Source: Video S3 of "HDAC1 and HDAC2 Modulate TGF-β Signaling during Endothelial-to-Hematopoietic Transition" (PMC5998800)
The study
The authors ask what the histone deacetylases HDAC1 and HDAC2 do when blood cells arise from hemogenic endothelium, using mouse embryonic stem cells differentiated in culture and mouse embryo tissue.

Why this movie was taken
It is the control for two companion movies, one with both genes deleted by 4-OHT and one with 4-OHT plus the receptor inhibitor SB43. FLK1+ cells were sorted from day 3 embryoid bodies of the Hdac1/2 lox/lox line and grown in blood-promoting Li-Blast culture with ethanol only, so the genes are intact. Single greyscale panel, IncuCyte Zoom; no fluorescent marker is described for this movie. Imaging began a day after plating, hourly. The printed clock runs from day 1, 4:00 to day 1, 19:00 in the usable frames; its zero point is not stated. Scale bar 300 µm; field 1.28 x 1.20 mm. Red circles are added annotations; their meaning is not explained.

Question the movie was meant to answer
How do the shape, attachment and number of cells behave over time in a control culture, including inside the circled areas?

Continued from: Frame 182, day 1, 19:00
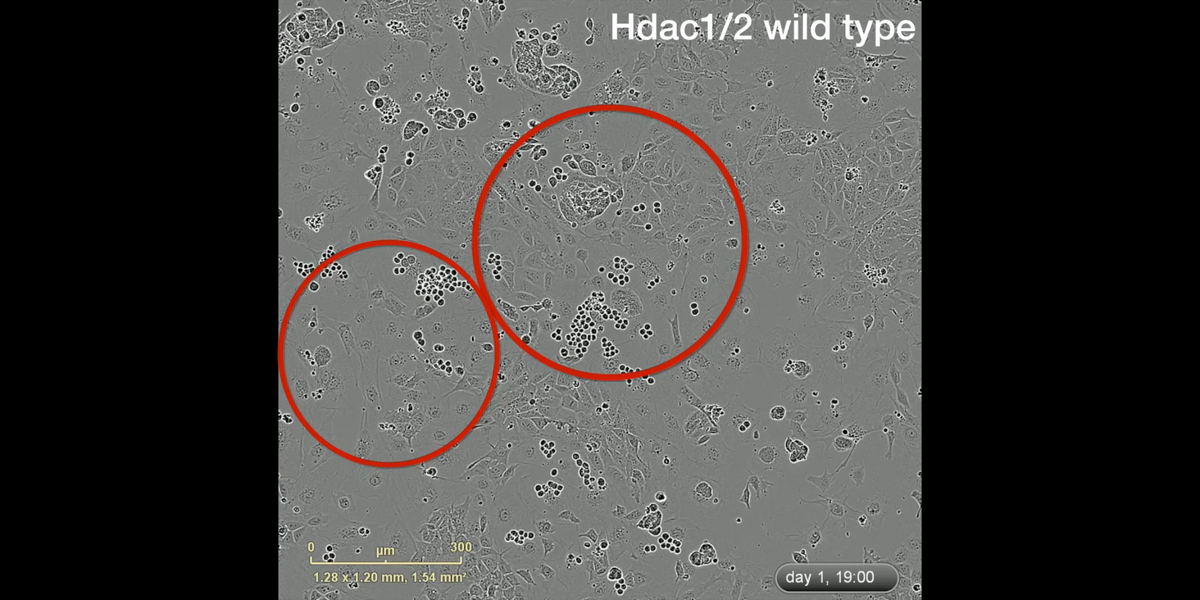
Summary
FLK1+ mesodermal progenitors with intact Hdac1/2 formed a mixed culture of flat, attached cells and round, refractile cells, probably early blood progenitors. At 4:00 most cells were spread, and round cells lay in small groups. The attached cells stayed motile: the elongated patch in the larger circle loosened at 5:00, and by 19:00 a more polygonal, continuous sheet lay there. At least one spread cell was in metaphase (12:00), so the flat cells also divide. The upper colony repeatedly drew into a dome and relaxed (domed at 9:00, 13:00 and 19:00), probably through actomyosin tension, without visible mass release.

Round cells split and rejoined hourly, as weak mutual adhesion would allow, and their number roughly doubled. In the larger circle it stayed near 45-50 until 9:00, reached about 76 by 12:00 and about 100 by 19:00. Division contributed: one large cell split in two at 14:00, and four cells became about eight half-volume cells at 18:00. Arrival and endothelial-to-hematopoietic transition may also have contributed. The best candidates for conversion are plump cells at the upper colony's left margin, which grew rounder between 17:00 and 19:00, but none could be followed individually. The group that appeared over the small mound at 9:00 has no established source; a thinner, smaller patch remained beneath it.

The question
The movie answers this partly. Flat cells reshape and persist as attached sheets and colonies in both circles. Round cells stay loosely cohesive, keep regrouping, and accumulate: between 4:00 and 19:00, from about 50 to about 100 in the larger circle, from about 20 to about 50 in the smaller, and from about 125 to about 250 across the field. These are minimum counts, because piled cells hide one another and cells cross the circle borders. One division per round cell over about ten hours would be enough to explain the rise in the larger circle, but hourly images without a marker cannot apportion division, arrival and flat-to-round conversion. In the companion field with both genes deleted, cells were mostly spread at day 1, 8:00 and I see no round groups as large as the control's at the same printed time. With SB43 added, small clumps are present by day 1, 7:00, many of them fragmented. These are single fields, so they suggest but do not prove HDAC dependence. It would fit other work in which GFI1 and GFI1B recruit a complex containing HDAC1 and HDAC2 to silence the endothelial programme (PMC4993433). The circles' purpose remains unstated.

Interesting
1. Round cells stay together while changing neighbours, as between 11:00 and 15:00. This could reflect weak adhesion or preference for a local substrate. I am confident of the regrouping, but not of its cause. Minute-scale imaging with integrin or cadherin blocking would test it.

2. The upper colony contracts and relaxes repeatedly, yet a few cells at its left margin stayed rounded when the rest spread again at 18:00. Colony-wide tension may be separate from the rounding of single cells, so one rounded image could be misread as transition. I am fairly confident of the cycles, less so that the marginal cells are blood-committed. Myosin inhibition with a RUNX1 or GFI1 reporter would test both.

3. Some small groups divide nearly together, most clearly at 17:00-18:00 near the larger circle's left edge, where number doubled and cell volume roughly halved. These may be blood clones sharing a recent ancestor and cell-cycle phase. Not all groups behave alike: the row of four at the lower right, formed at 14:00, had not divided again by 18:00. I am confident of the division, and moderately so of shared ancestry. Sparse multicolour labelling, a FUCCI cell-cycle reporter and CD41 staining would test clonality, timing and identity.

